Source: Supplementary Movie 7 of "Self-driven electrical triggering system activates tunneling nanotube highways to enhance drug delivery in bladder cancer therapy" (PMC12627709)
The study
The authors make barium titanate (BTO) nanoparticles that produce charge under mechanical force or ultrasound, add folic acid (FA) for targeting, and study how they move in and between cultured MB49 mouse bladder cancer cells.

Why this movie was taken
It is one of three photobleaching (FRAP) movies; the other two are free Cy5 and the nanoparticles without ultrasound. Here live MB49 cells were incubated with Cy5-labelled BTO-Cy5/FA (50 µg/mL) for 6 h, washed, and given ultrasound for 30 s (1.0 MHz, 0.5 W/cm², 50% duty cycle). Red is Cy5; blue, where visible, is Hoechst 33342. Single panel. Circle 1 lies on the cell and is presumably the bleached region; circle 2, of similar size, lies outside it and is presumably the blank control. Bleaching used the 640 nm laser at 100% and was set to stop when the region fell to 30% of its starting fluorescence. No clock is visible in the frames seen; the frame interval is not stated. The paper's figure scale bar is 10 µm.

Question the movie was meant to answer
How does the Cy5 signal in the bleached region change over time, during and after bleaching?

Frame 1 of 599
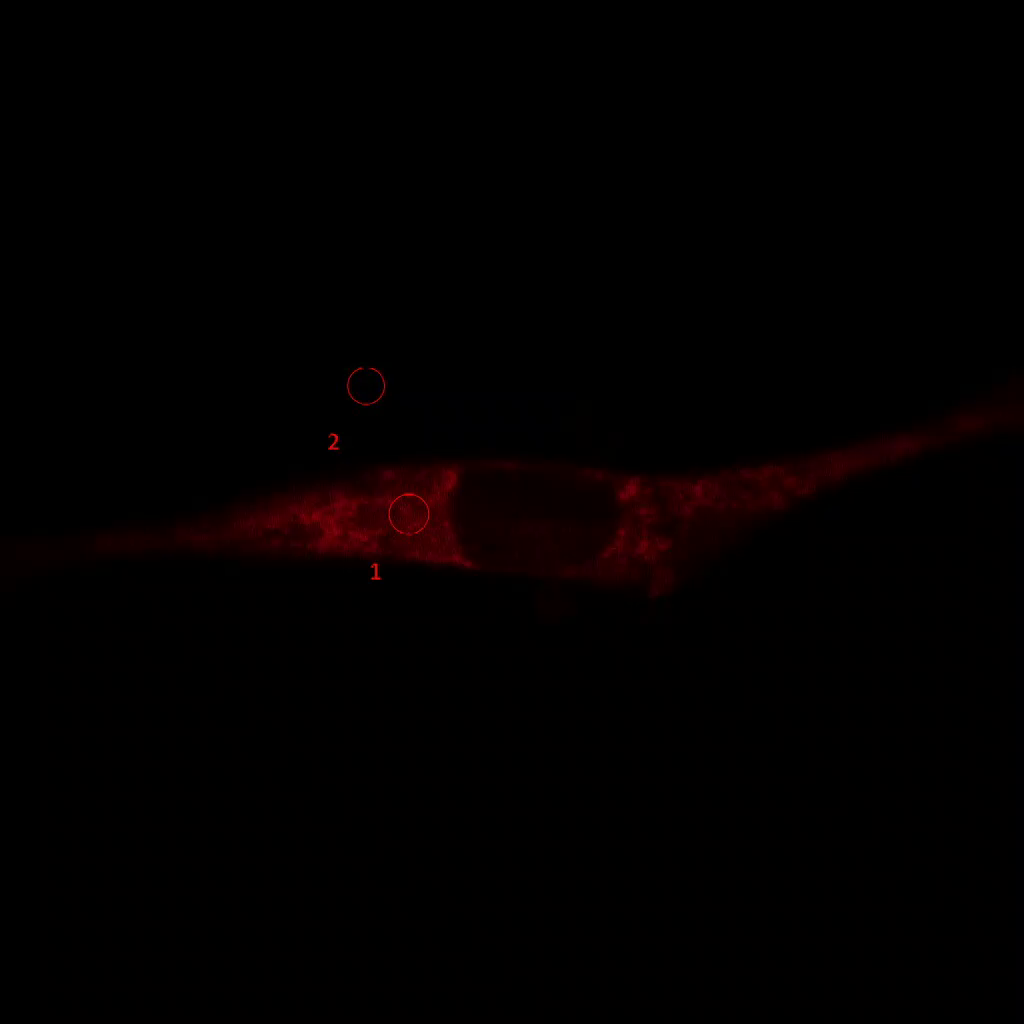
An MB49 bladder cancer cell has taken up Cy5-labelled BTO/FA particles and holds the label in its cytoplasm. The cell is stretched into a spindle, and a clumpy, net-like Cy5 signal packs the cytoplasm at both ends of a large dark oval, almost certainly the nucleus, although no Hoechst signal is evident here. The label thins out along the two tapering processes, and the nucleus largely excludes it.

In other cells, folate-bearing particles usually enter by endocytosis, and motors then carry the vesicles along microtubules, often gathering them near the nucleus. The clumps fit that route, but a diffuse haze between them could be particles or dye free in the cytosol, or out-of-focus vesicles. Ultrasound might loosen this confinement by charging the particles or disturbing membranes.

Bleaching will destroy Cy5 in a patch of cytoplasm beside the nucleus (circle 1). Any later recovery there would require intact Cy5 to move in from the rest of the cell, by diffusion or vesicle transport, whereas trapped label would leave the patch dark. Cy5 reports the dye, so detached dye would count as well.

For now the patch holds modest, uneven signal, somewhat weaker than the brightest clumps nearby, with no sharply bleached disc; this looks like the starting state.

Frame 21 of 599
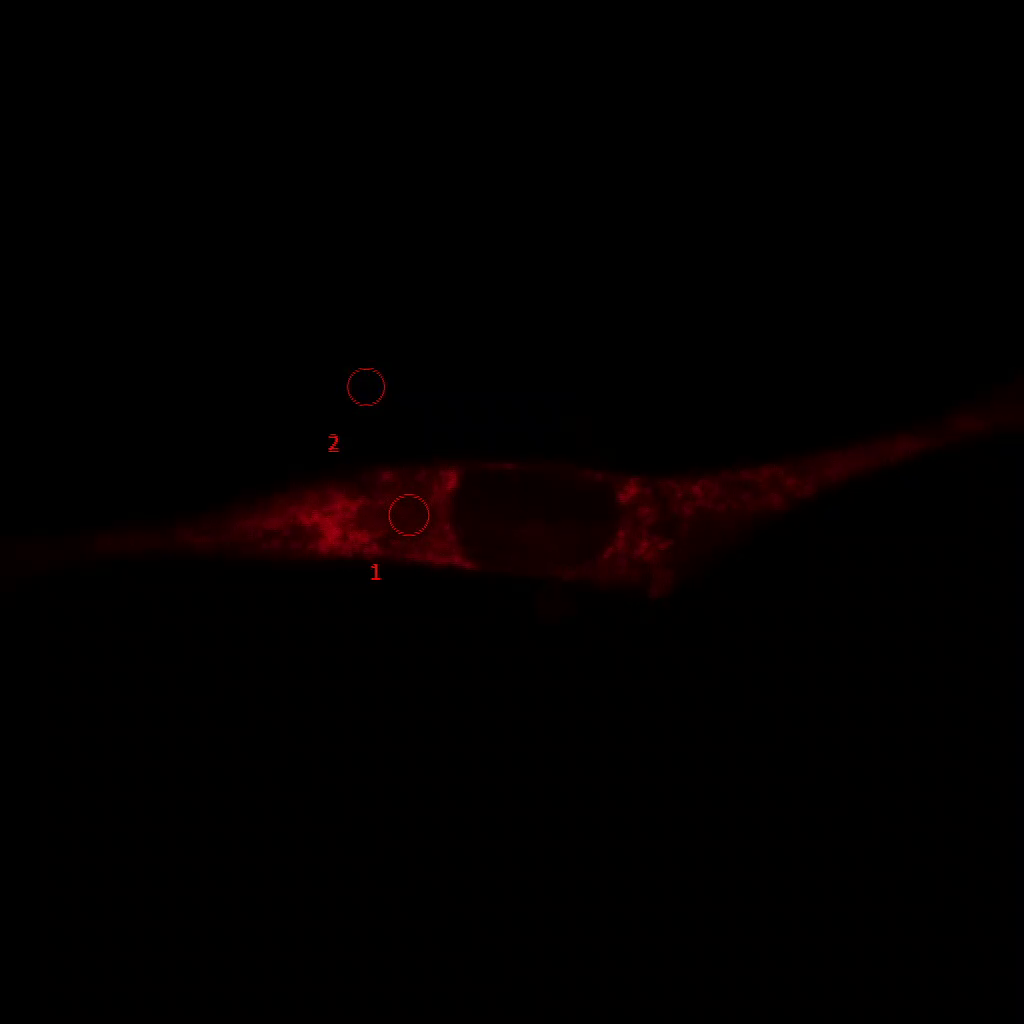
Bleaching is destroying Cy5 in the patch of cytoplasm beside the nucleus, so the particles there go dark without necessarily leaving. The patch keeps its signal through frame 4, falls to about 55% of it by frame 15, its small central clump included, then holds that level through frame 21. Label just outside the patch fades only slightly and the cell keeps its shape, so this is local dye loss rather than cell damage or whole-field fading.

The steady level is short of a complete bleach. Either intact Cy5 is held in structures that enter or leave slowly, or the laser is still destroying label about as fast as it arrives; these frames cannot show when bleaching stopped. The dim gap between the patch and the main clump was there at the start, so it is not evidence of depletion by exchange.

That clump, farther from the nucleus, brightens by about a quarter while label across the nucleus does not change. Relief of Cy5 self-quenching is a good candidate: in HeLa cells, mitochondria loaded with a cationic dye brightened and then faded under strong light, attributed to release of aggregated dye as they depolarised (PMC8161535). Whether any label here sits in mitochondria is not shown, and vesicle gathering or focus drift could also brighten the clump.

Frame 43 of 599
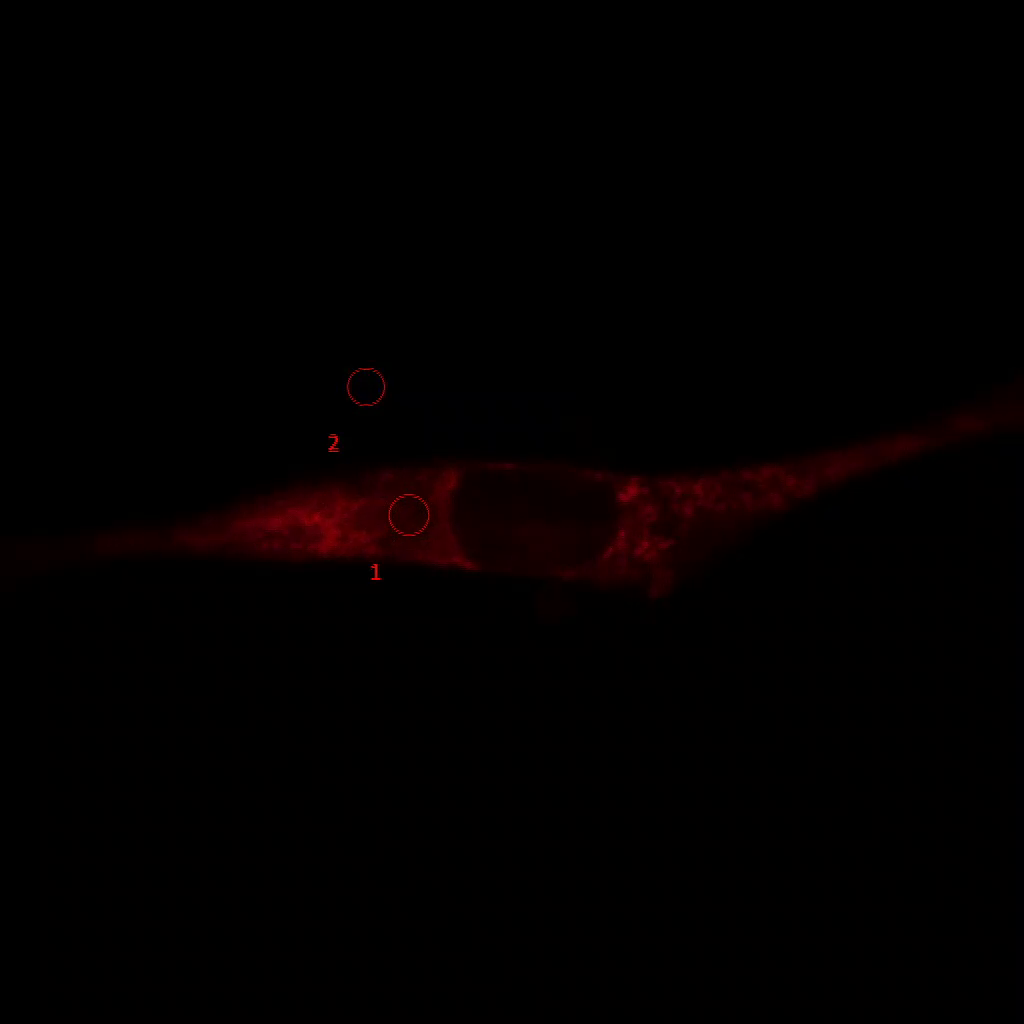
Cy5 brightening is spreading outward from the bleached side of the cell while label nearer the patch fades. The main clump peaks about six frames into this interval and then loses its gain, whereas the cytoplasm beyond it, toward the tapering process, brightens by about 30%. The label between patch and nucleus dims. The bleached patch shows no recovery, edging down from about 55% to 53% of its starting signal.

A brightening that moves away from the patch, with fading behind it, fits label being released from where it was packed and quenched, then lost to bleaching or spread through the cytosol. The clump's bright strands fade and blur as expected if vesicles or other labelled compartments give up their contents, but labelled vesicles moving outward would look similar. A slow focus tilt is less likely to make an outward-moving front, though it cannot be excluded.

Puncta on the far side of the nucleus look slightly crisper and gain about 6%, so the cell is not fading uniformly. The patch stands out less mainly because its surroundings have smoothed and dimmed, so lower contrast is not proof of refill. The clump's earlier brightening has reversed, which weakens the idea of steady vesicle gathering there. The cell outline stays intact.

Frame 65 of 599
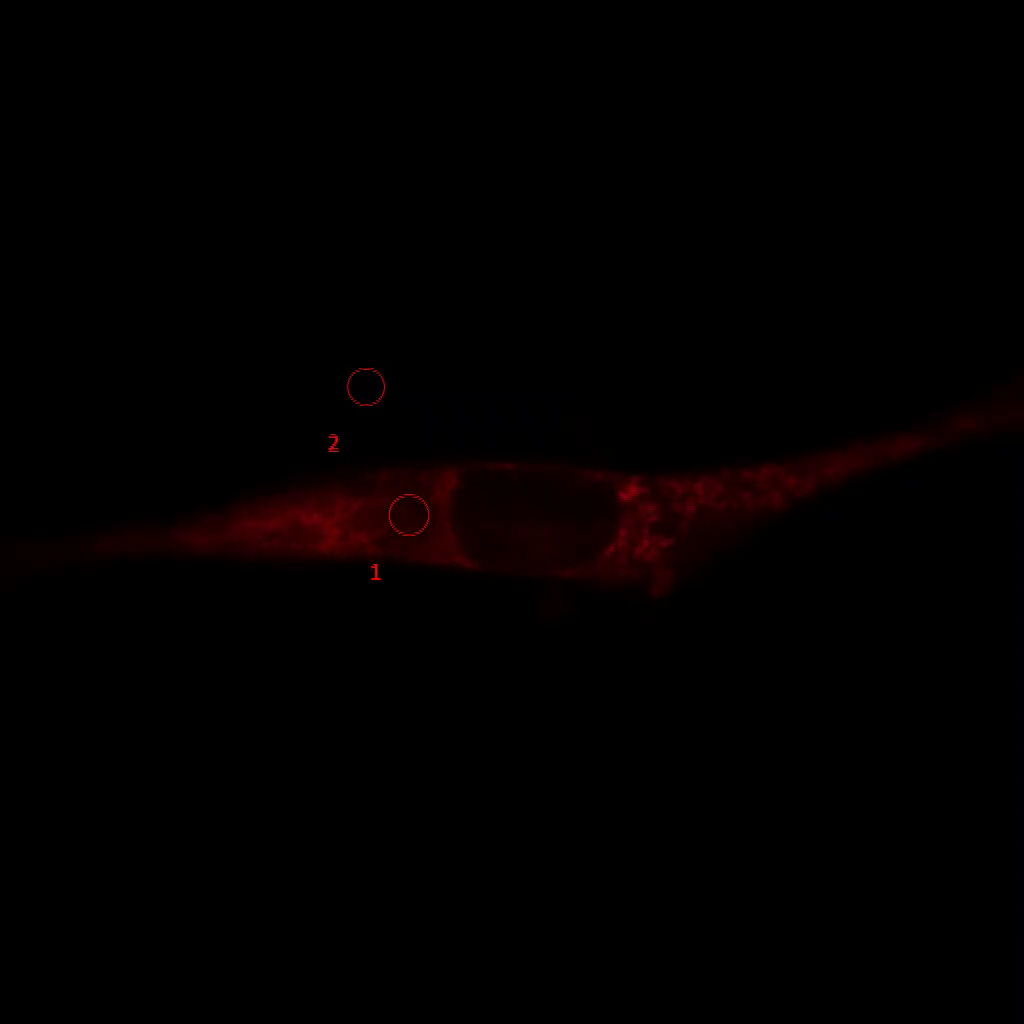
The cytoplasm on the bleached side keeps losing Cy5, and the bleached patch falls with it, from about 53% to 45% of its starting signal. A patch that only had to wait for refill would hold or rise, so its further fall suggests that Cy5 there is still being destroyed, or that its supply is shrinking. The main clump dims by about a fifth, but its branching strands and the label-poor gaps between them stay recognisable in the same places. The label is therefore mostly fading in place, which weakens my earlier suggestion that vesicles are dispersing. The gaps are probably organelles or other regions that carry little label.

The cytoplasm toward the tapering process reaches its brightest early in this interval and then levels off, so the outward brightening has about run its course there. Puncta across the nucleus gain about another 5% and stay crisp, so uniform fading from imaging is unlikely to explain the loss. A mobile fraction, perhaps small particles or detached dye, could be exchanging with the patch and draining nearby label, with the nucleus slowing exchange with the far side. Stray bleaching light or a slight focus tilt could produce the same one-sided dimming.

If Cy5 is entering the patch, it is too little to see, or is bleached on arrival. The persistent network favours much of the label being held in vesicles or slow-moving clusters.

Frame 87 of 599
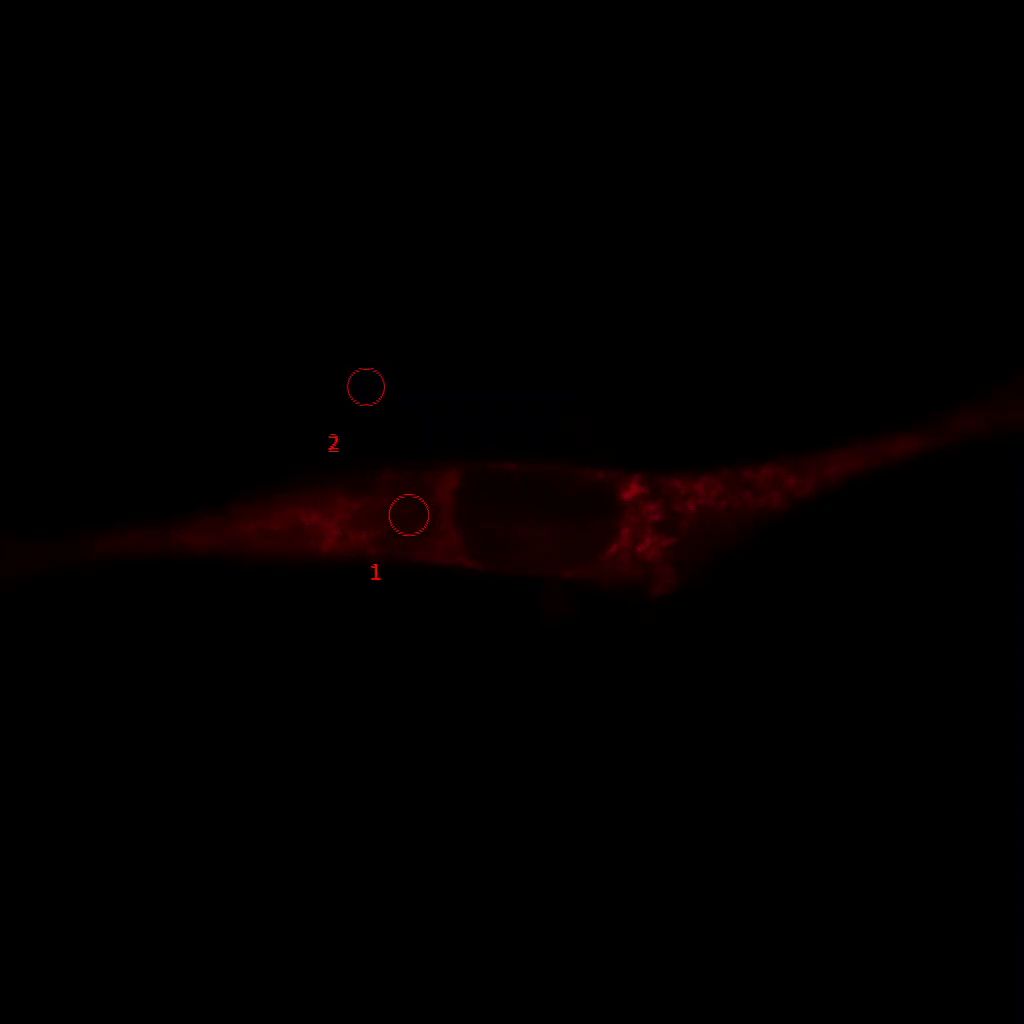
The cytoplasm on the bleached side is still losing Cy5 signal, and the bleached patch falls further, to about 38% of its starting brightness. The main clump dims gradually rather than in one step, by about a sixth, while its forked strands and the label-poor pocket they enclose stay in place. Much of the label there therefore seems held on slow or anchored structures and is not spreading out as a whole. The cytoplasm toward the tapering process has now turned from brightening to fading, losing about a fifth.

The loss is graded around the patch: the label immediately surrounding it has dropped to little more than half of its starting brightness, while the clump farther out keeps more. If the laser is still on, mobile Cy5 lost as it passes through the patch would drain the nearest cytoplasm first; stray bleaching light would give the same gradient, so it does not separate the two.

Puncta across the nucleus brighten by about 8%, so the cell has not faded uniformly. The far side may be starting the same brightening that the clump showed earlier, although a slow focus change remains possible. The cell's shape gives no sign of damage.

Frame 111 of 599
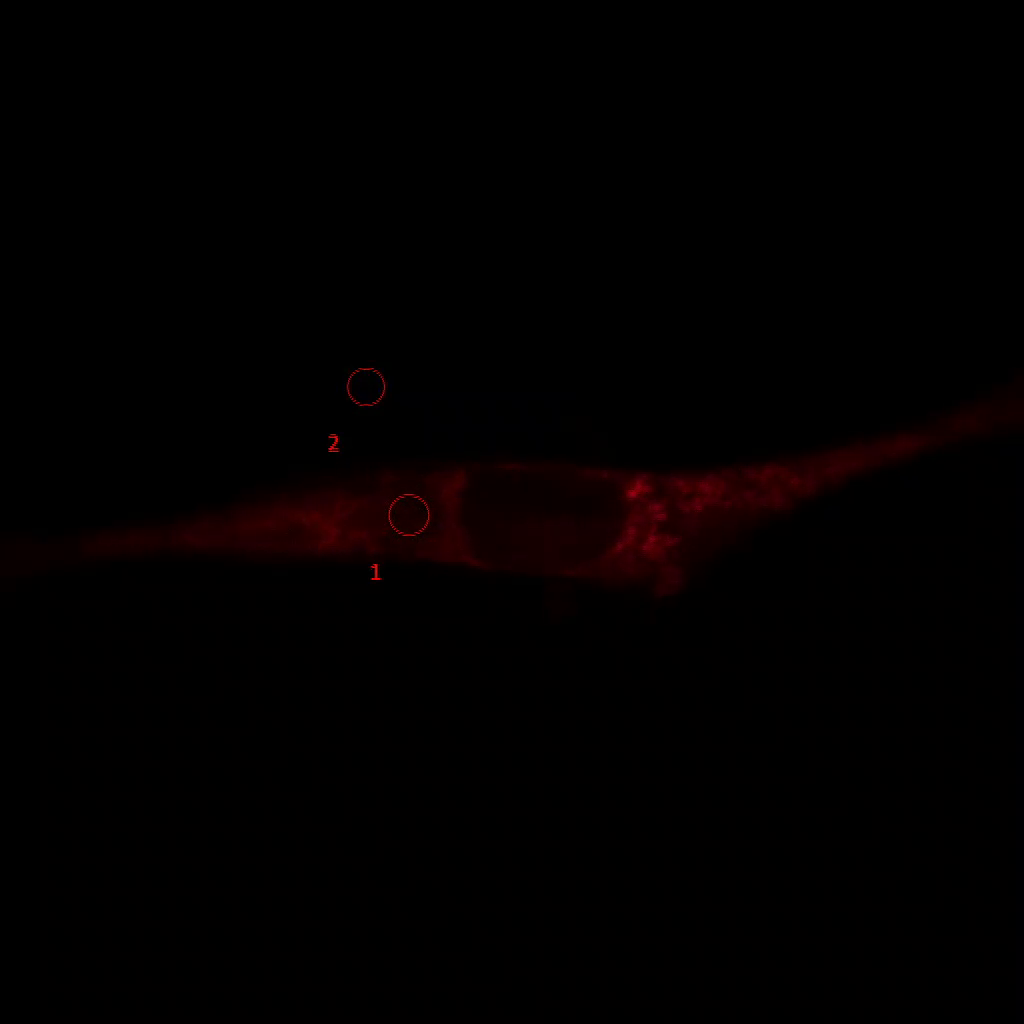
The cytoplasm on the bleached side continues to lose Cy5, with the main clump, the haze around it and the tapering process all fading together, while the bleached patch sinks to about a third of its starting signal. The fork and its label-poor pocket persist, so much of the remaining label still appears confined to slow structures, probably vesicles. Across the nucleus the opposite happens: the perinuclear puncta gain about another 10%, and label farther along that side begins to brighten too. One-sided loss fits a mobile fraction draining through a patch where Cy5 is still being destroyed, with the nucleus slowing exchange. The far-side gain needs another cause, such as label moving in, quenched dye being released there, or a tilting focus.

The nucleus and the puncta beyond it shift together slightly away from the patch, by about an eighth of the patch's width, while the fork hardly moves. This looks more like a small internal or cell-shape movement than stage drift, although focus tilt could mimic it. The cytoplasm between patch and nucleus widens accordingly, so any signal gained at the patch's nuclear edge could come from this movement rather than diffusion.

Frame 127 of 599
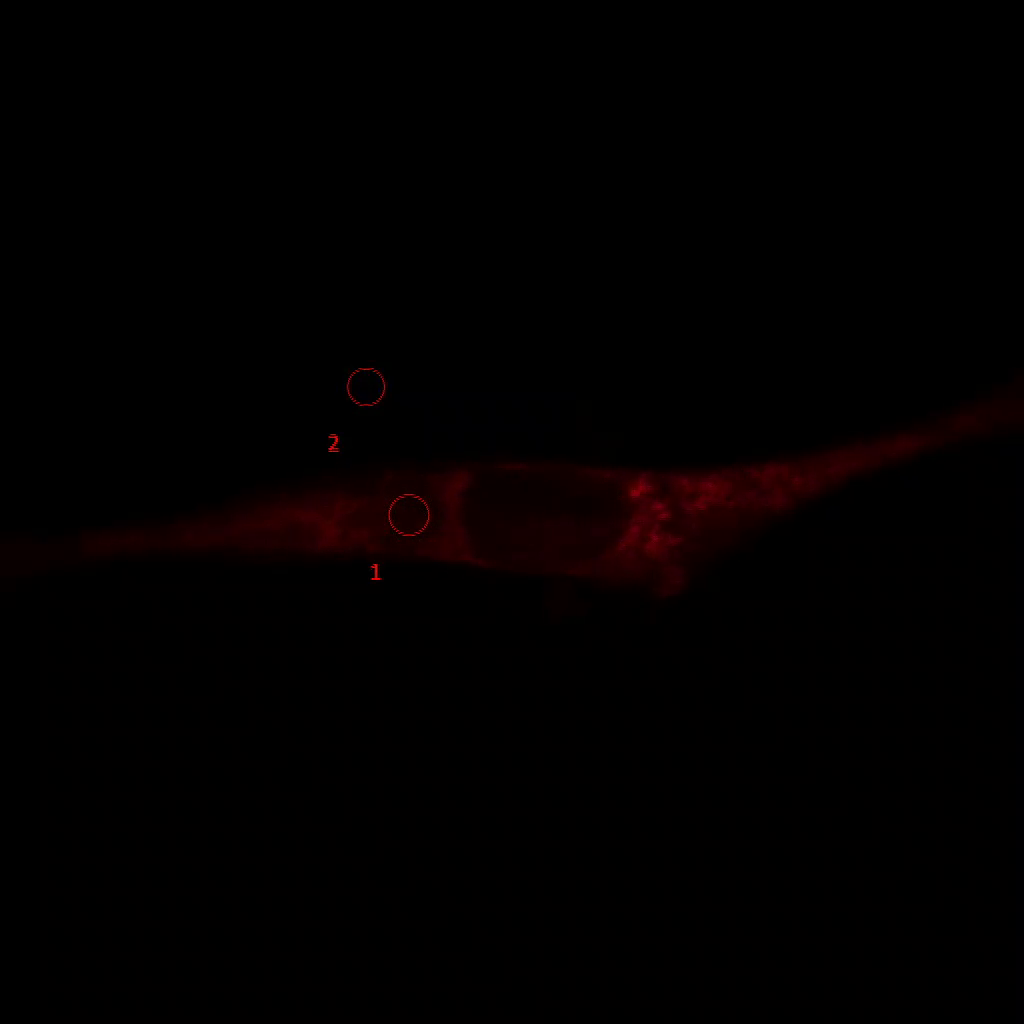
The far-side Cy5 clusters stay essentially parked: next to the nucleus, the brightest cluster and its neighbours keep their shapes and spacing throughout, changing only slightly in brightness. That suggests label held in vesicles or particle aggregates that are confined or tethered, probably in crowded perinuclear cytoplasm, rather than particles diffusing freely. A small label-poor pocket becomes clearer among the clusters farther out, probably through minor local rearrangement or a slight focus change.

On the bleached side, the forked strands continue to soften into the surrounding haze, so the fork is now less distinct than my last note implied. Mobile label may be draining or redistributing, but defocus would also blur these strands. The bleached patch remains dark without clear refill, while a strip of label persists between it and the nucleus. Any exchange into the patch is therefore too small to see, or the arriving Cy5 is still being bleached.

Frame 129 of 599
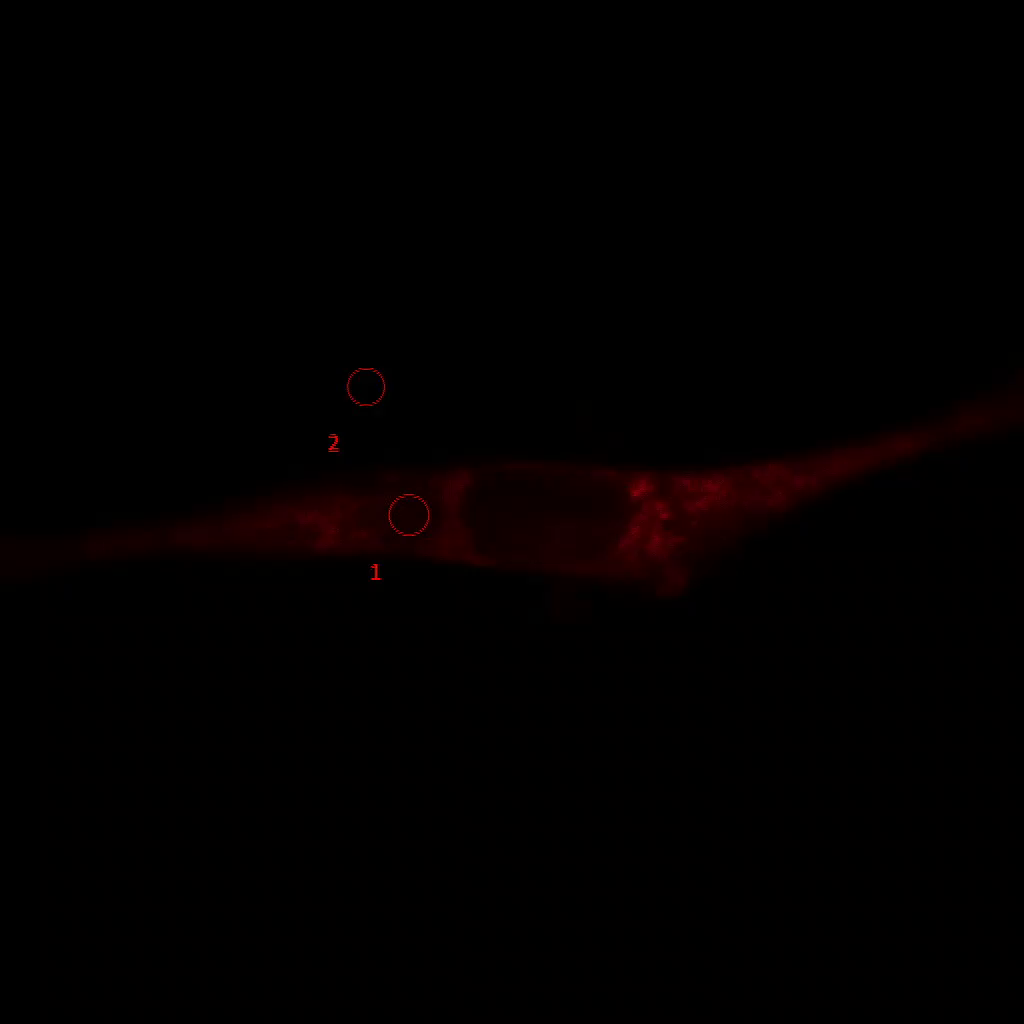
The Cy5-labelled structures show no clear biological rearrangement here. Fine texture changes on both sides of the nucleus at once, in a single frame step, while the cell outline and the main far-side clusters stay in place. Vesicle transport or diffusion would be unlikely to alter distant parts of the cell together like this, so a video refresh, a focus step or a gap in acquisition is more likely.

On the bleached side, the label looks clumpier again where the forked strands had blurred. This weakens my last note's suggestion that their softening reflected draining or redistribution, because discrete label, probably in vesicles, had apparently remained there. Across the nucleus, the clusters soften slightly but keep their arrangement, so this is not evidence of release.

The bleached patch remains dark, with label still present on either side of it. The step therefore brings no visible recovery, and it does not establish that bleaching has ended.

